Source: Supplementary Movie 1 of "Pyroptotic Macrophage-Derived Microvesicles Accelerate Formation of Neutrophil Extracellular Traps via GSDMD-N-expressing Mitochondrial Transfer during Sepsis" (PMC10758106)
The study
The authors collect microvesicles (submicron membrane vesicles) shed by macrophages undergoing pyroptosis, a lytic form of cell death, add them to isolated neutrophils, and test how the neutrophils respond. In the wider study, PBS and microvesicles from untreated macrophages are the controls.

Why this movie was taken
To follow individual cells over time, alongside still images taken after 4 h of treatment. It is a single greyscale transmitted-light field with no visible fluorescent marker, so contrast reflects only cell shape, texture and focus. The cells are human peripheral blood neutrophils treated with microvesicles from pyroptotic macrophages; no control panel is shown. The species is taken from the matching figure legend, as the movie's own caption gives no details. Black bands above and below are borders. There are 109 frames; frame interval, total duration and scale are not stated, and no clock or scale bar is visible in the frames supplied.

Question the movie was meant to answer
Does the appearance of neutrophils change over time in the presence of these microvesicles, and if so, how?

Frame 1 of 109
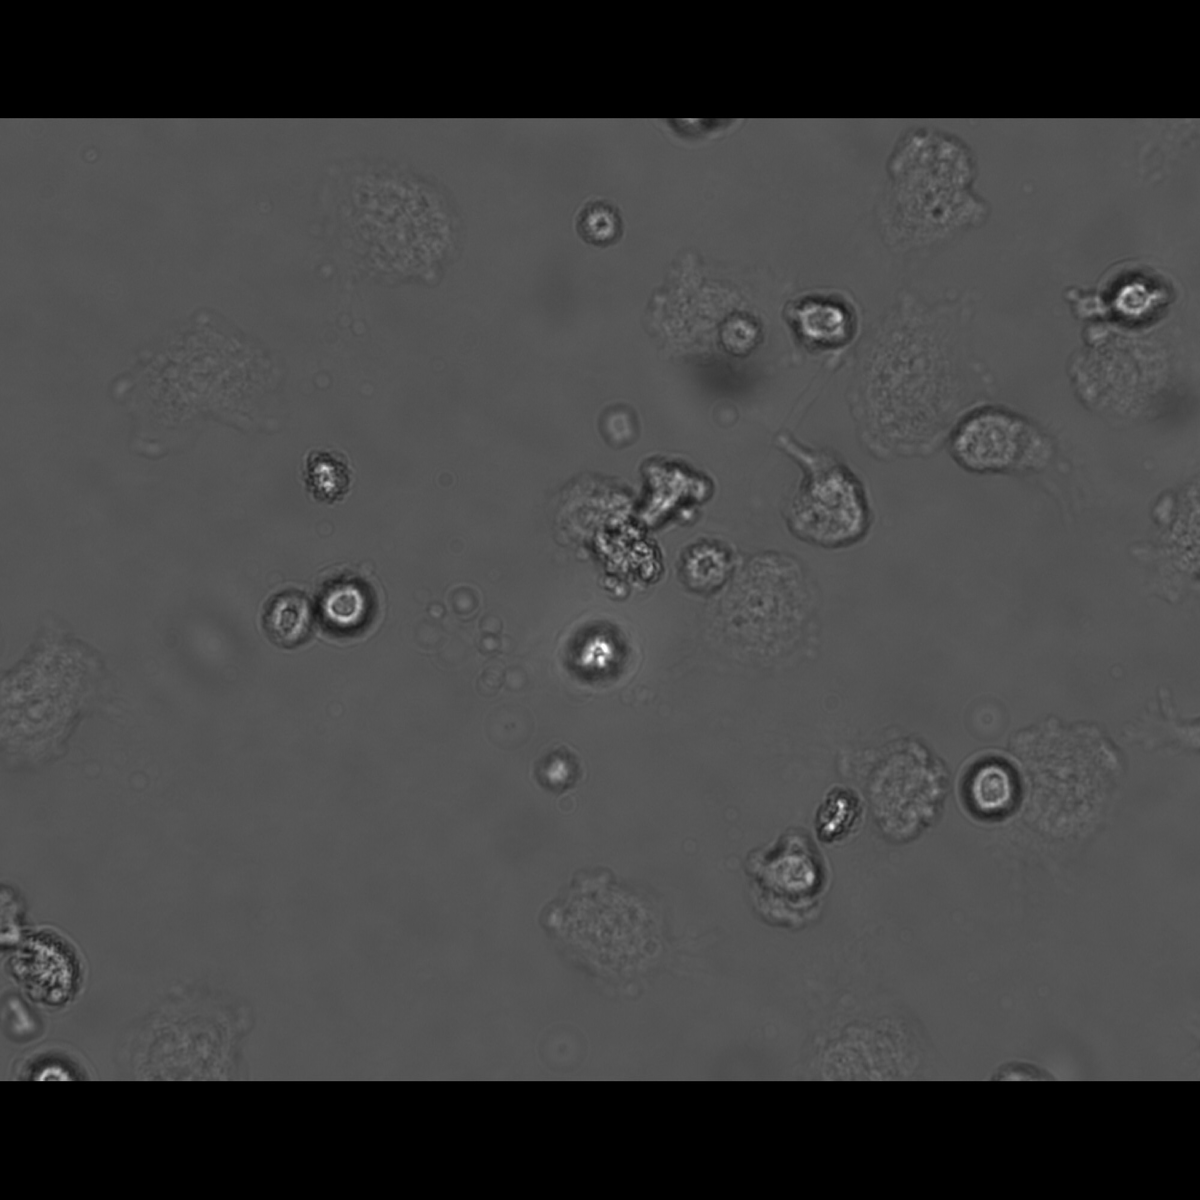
Neutrophils are short-lived white cells with a lobed nucleus and a cytoplasm packed with granules of proteases and antimicrobial proteins. Normally they are round in blood. When stimulated they adhere, polarise by pushing an actin-rich front ahead of a contractile rear, and crawl, engulf or degranulate. Strong stimuli can also drive lytic death, including release of decondensed chromatin as extracellular traps (NETs). The experiment asks whether microvesicles from pyroptotic macrophages, which may carry membrane proteins and danger signals from the dying cell, push neutrophils toward one of these fates. Single submicron vesicles are probably too small to identify here.

The population is already mixed. Some cells remain compact and refractile, so they are rounded and weakly spread. One near the centre has a broad body, a narrow tail and thin fibres beyond it, suggesting polarity and adhesion, with the tail probably a trailing uropod. Many others are wide, thin and faintly granular with ragged edges: they could be spread living cells, or flattened remnants that have lost cytoplasm and membrane integrity. A knobbly central cluster and scattered small spheres may be blebbing cells and debris. One unlabelled frame cannot separate activation from death, nor show whether the vesicles caused this state.

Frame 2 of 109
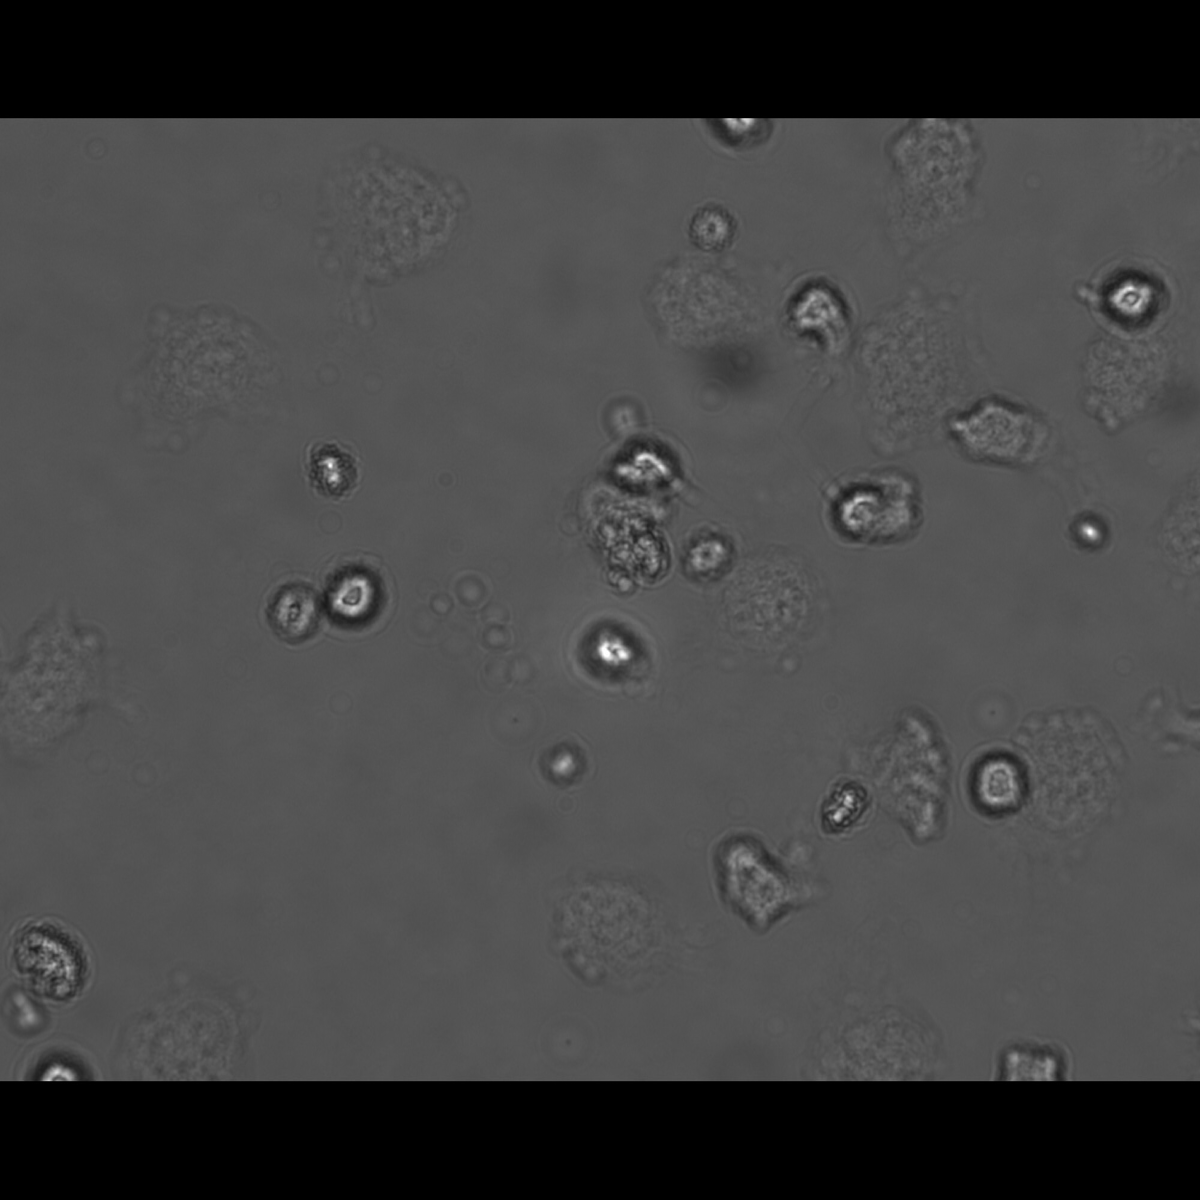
A subset of neutrophils is actively remodelling its cytoskeleton, so these cells were alive and motile over this interval. The tailed cell near the centre has apparently drawn in its tail and become a thick, refractile body with a flatter lobe. This fits myosin-driven retraction of the rear with actin-driven protrusion elsewhere, although the unknown frame interval leaves its identity slightly uncertain. The angular cell touching the knobbly cluster has rounded up, while a cell lower in the field has become angular and extends a thin sheet, probably a lamella.

Most of the very thin, granular cells hold their position and outline with only small edge changes, so they remain either firmly spread cells or inert remnants. One thicker flattened cell, beside a small refractile one, has become elongated and ridged, suggesting that it can still contract. Several round cells barely change. Small spheres appear or shift, but their origin is unclear. No cell is clearly seen to lyse.

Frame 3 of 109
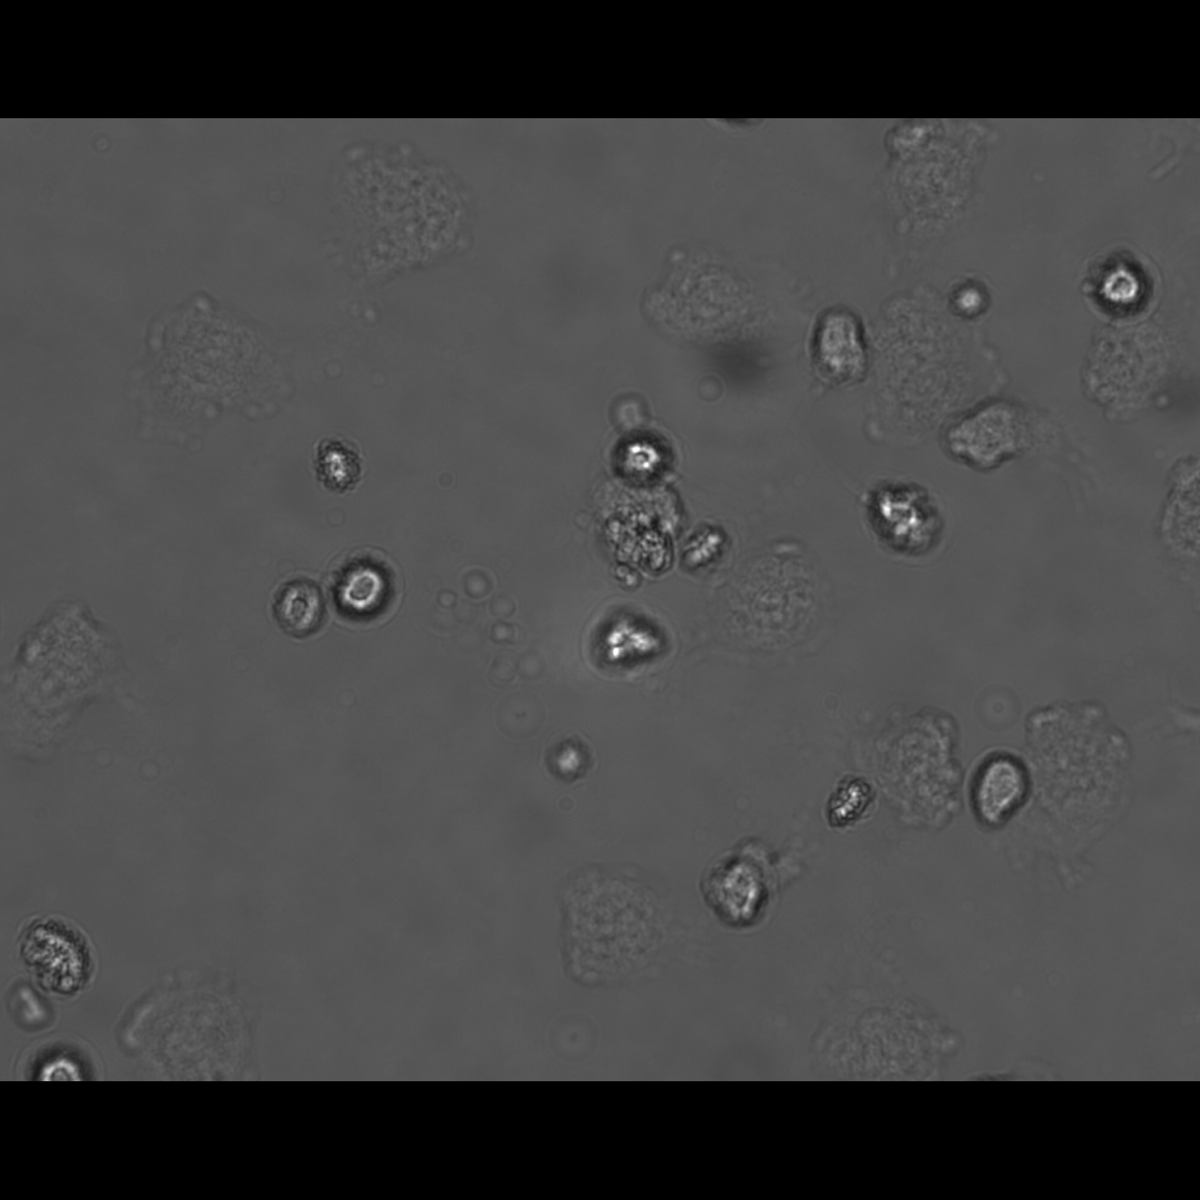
Several neutrophils keep switching between spreading and rounding, which needs working actin and myosin, so they are still alive. The formerly tailed cell has lost its flatter lobe and contracted into a compact, refractile body. The cell low in the field has also rounded, leaving only a faint veil beside it. Two round cells go the other way: one below the knobbly cluster is now wedge-shaped, and one between two flat cells is oval, so they are probably beginning to polarise.

The ridged flat cell has spread back into a broad, granular disc with a lumpy rim. Flattening can therefore be reversible and need not mean death. A few other thin cells gain thicker folds or knobs along their edges, suggesting that some still have active margins, although blebbing or a slight focus change could look similar. Most keep their footprint. No rupture or chromatin release is evident.

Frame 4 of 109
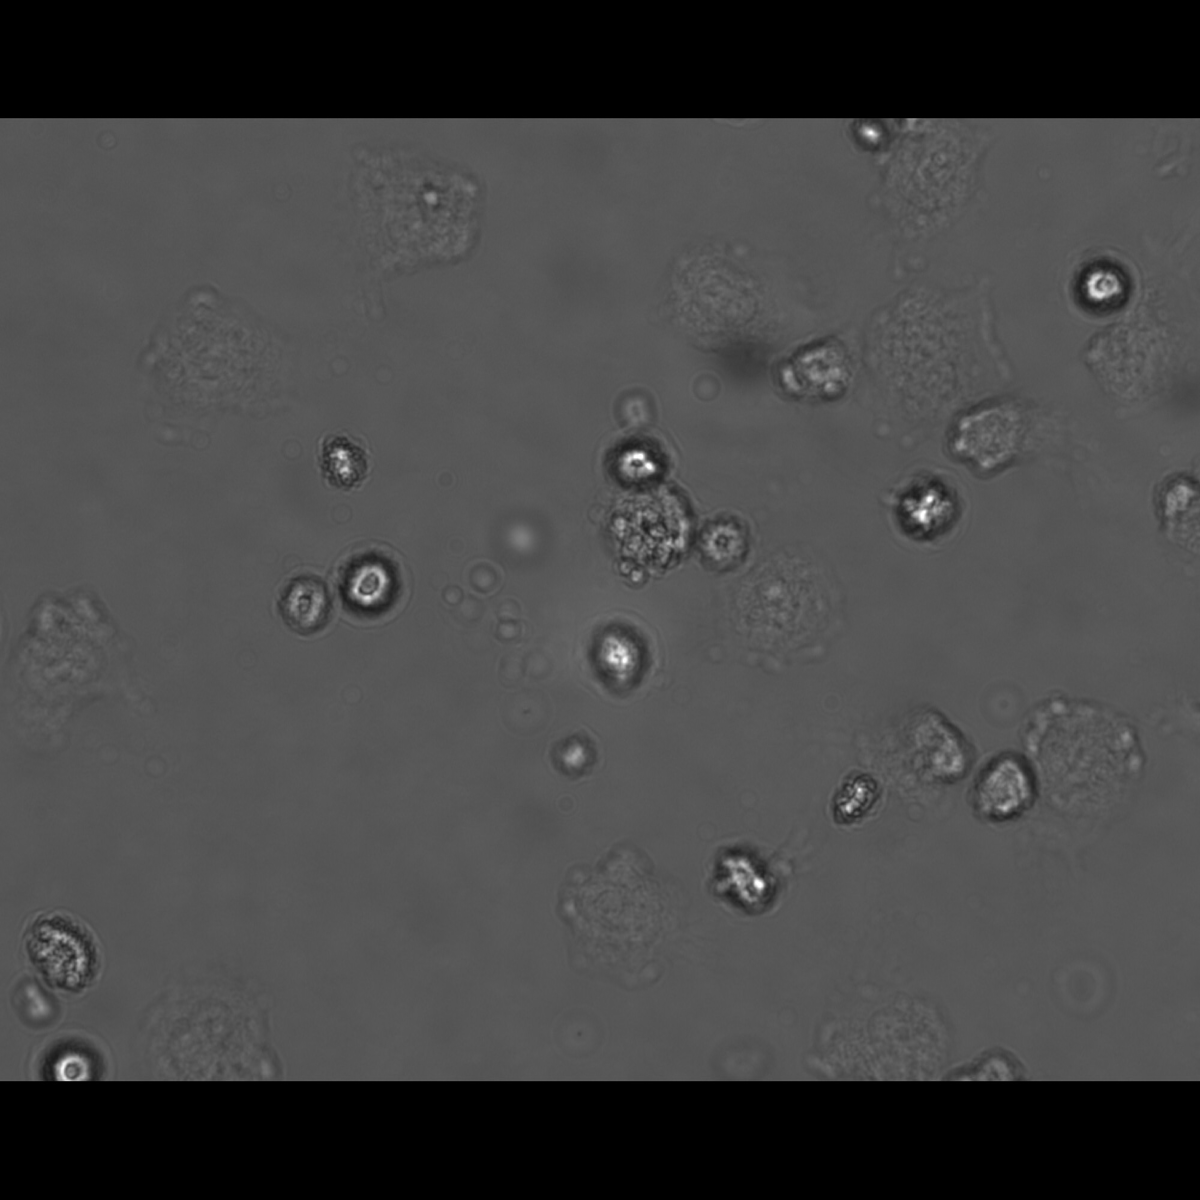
Neutrophils are still cycling between spreading and contraction, and the evidence that flat cells are alive gets stronger. The flat cell beside the small refractile one, which had re-spread, has again gathered its cytoplasm into a thick, ridged body at one side, leaving a thin granular skirt. Repeated switching like this needs working actomyosin. The flat cell at the upper left now has a firmer, angular margin and a narrow extension behind it, probably a lamella and trailing tail. Another, lower down, has pushed out new lobes.

The blocky cell beside the largest flat cell has turned and moved off, with knobs along its edge, so it is probably crawling. The wedge-shaped cell below the knobbly cluster has become a compact oval again, which weakens my suggestion that it was starting to polarise. The low cell has also drawn in its lobe, leaving faint strands that are probably retraction fibres.

Other thin cells remain ambiguous. No lysis or NET release is evident.

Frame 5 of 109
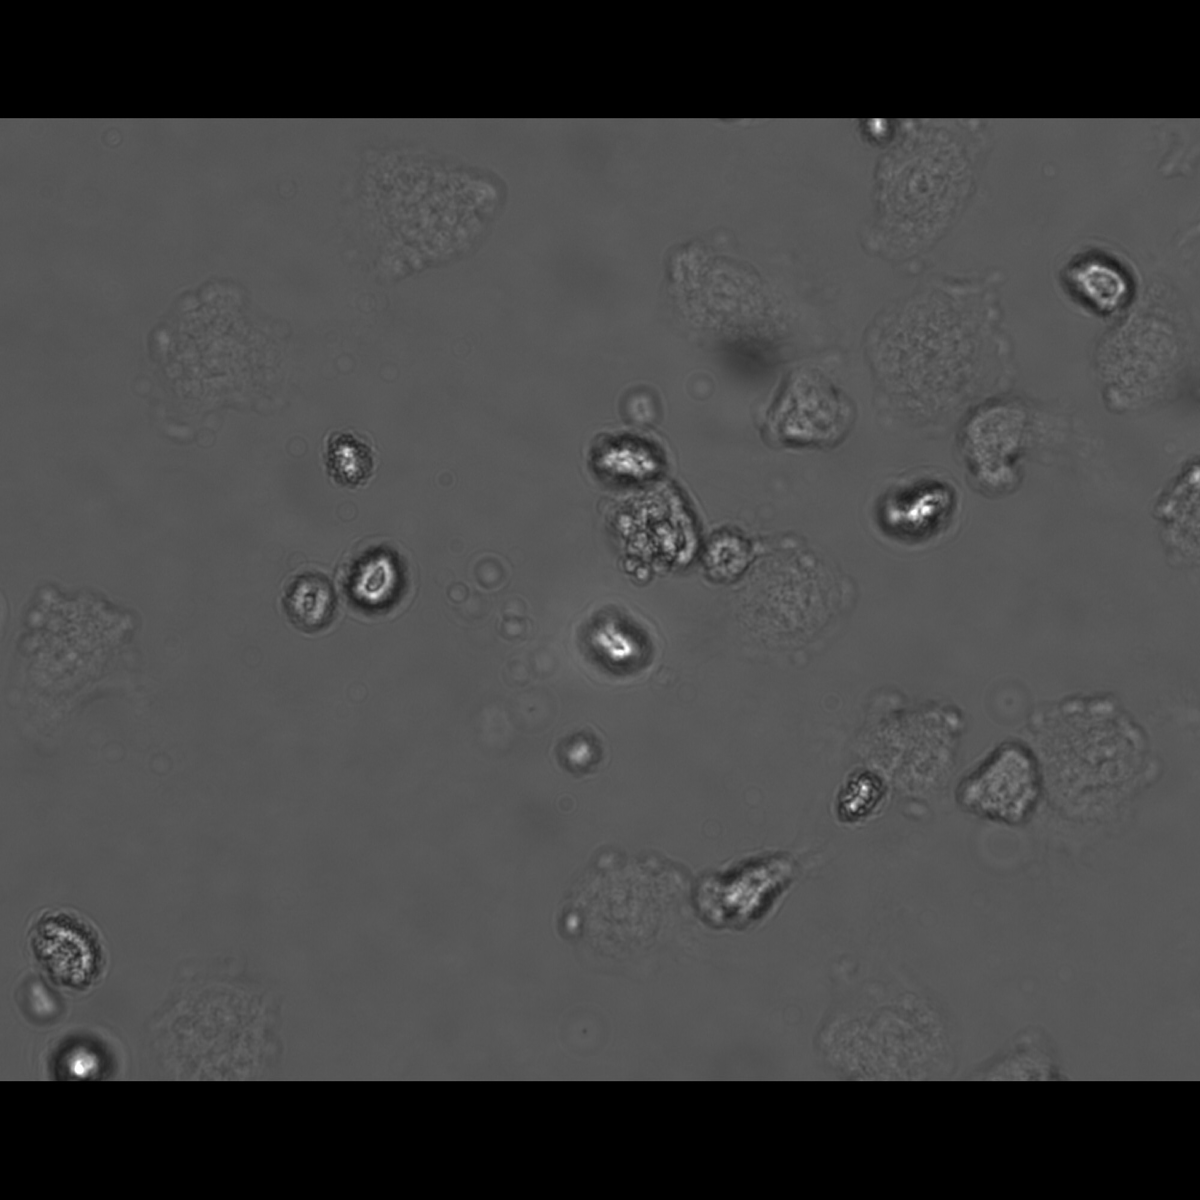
Polarisation is spreading to more neutrophils. The low cell, which had rounded up, has stretched into a tapered body: its blunt end now meets the neighbouring flat cell, while its narrow end points back toward faint fibres. This fits actin-driven advance at the front with a still-tethered uropod, though contact does not show that it is targeting that neighbour. The thick cell beside the largest flat cell has spread into a wedge, and several round cells have become oval, a weaker sign of polarisation.

The flat cell beside the small refractile one has spread its ridged body into a broad, lumpy-rimmed disc again, now a repeated cycle of contraction and spreading. The upper-left flat cell has drawn in its tail and become triangular, so it too is probably crawling.

The knobbly cluster now has a smooth, curved margin on one side, suggesting that it includes a living cell, perhaps carrying attached or engulfed material. The small granular bodies stay compact and may be dying or dead. No lysis is evident.

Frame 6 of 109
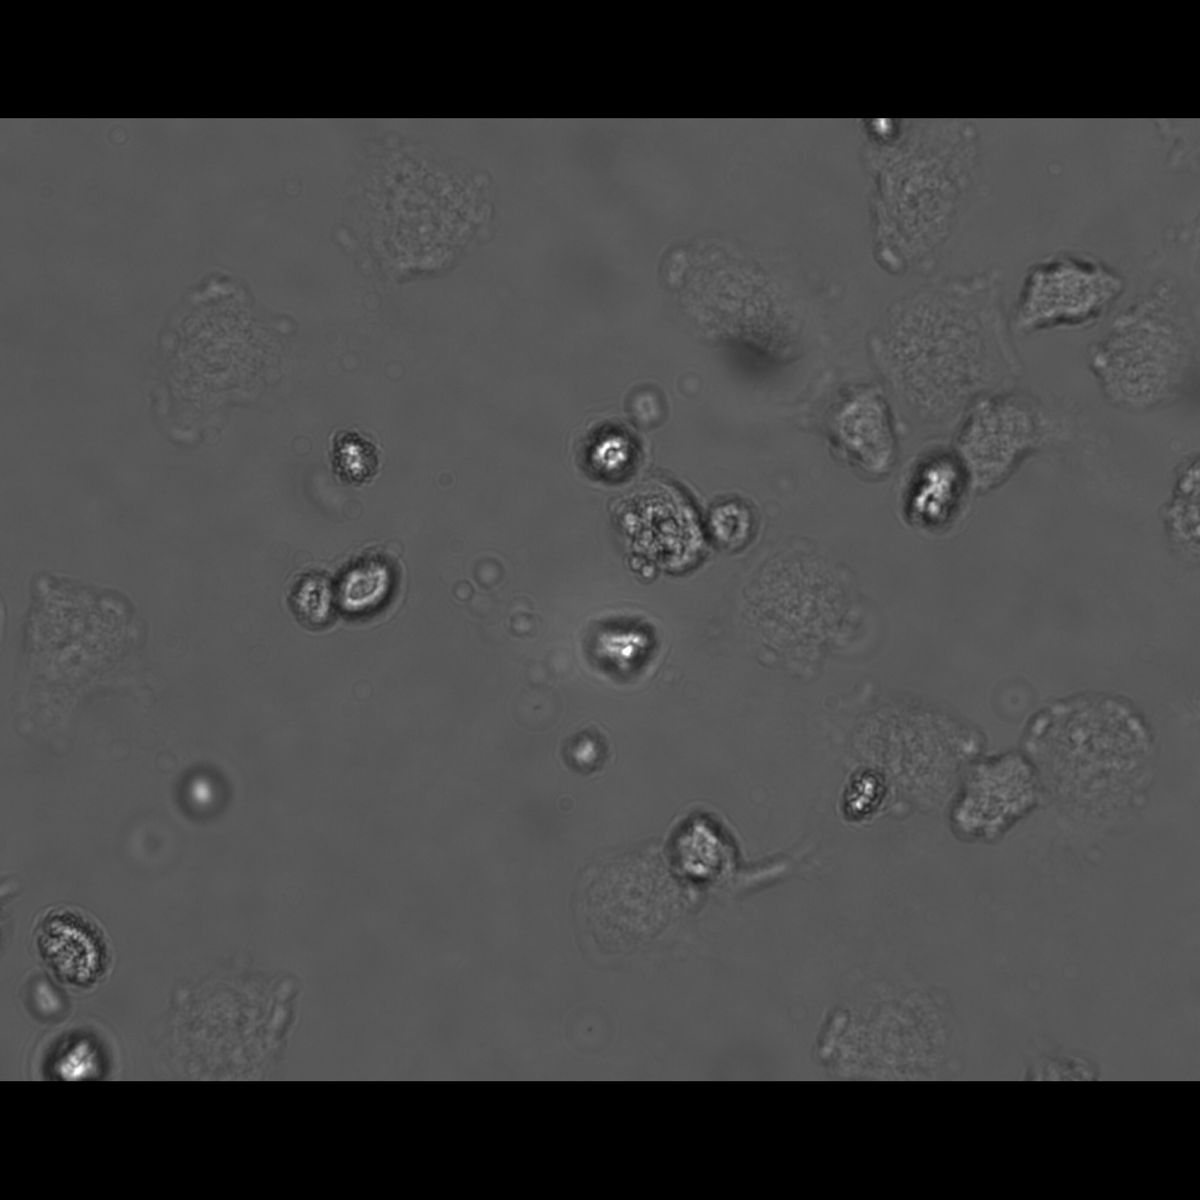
Neutrophils are moving from rounding into adhesion and crawling. The low tapered cell has shifted its thick body onto the edge of its flat neighbour, leaving a thin, straight tail along its former axis. This supports the earlier uropod reading: the front probably advanced while the rear stayed attached. That neighbour has lost its marginal knobs and become smoother, so they were probably transient protrusions or blebs.

The refractile cell at the upper right has flattened into an angular, pointed body, a clear switch from round to spread. The wedge-shaped cell beside the largest flat cell has also thinned into a ragged lamella. Near the centre right, one thick cell has moved toward its neighbours, while a refractile cell now touches another that has broadened. These contacts could be chance collisions and do not show chemotactic signalling.

The small granular bodies remain compact and inert. A defocused sphere that has newly appeared on the left is probably a floating cell. No lysis or NET release is evident.

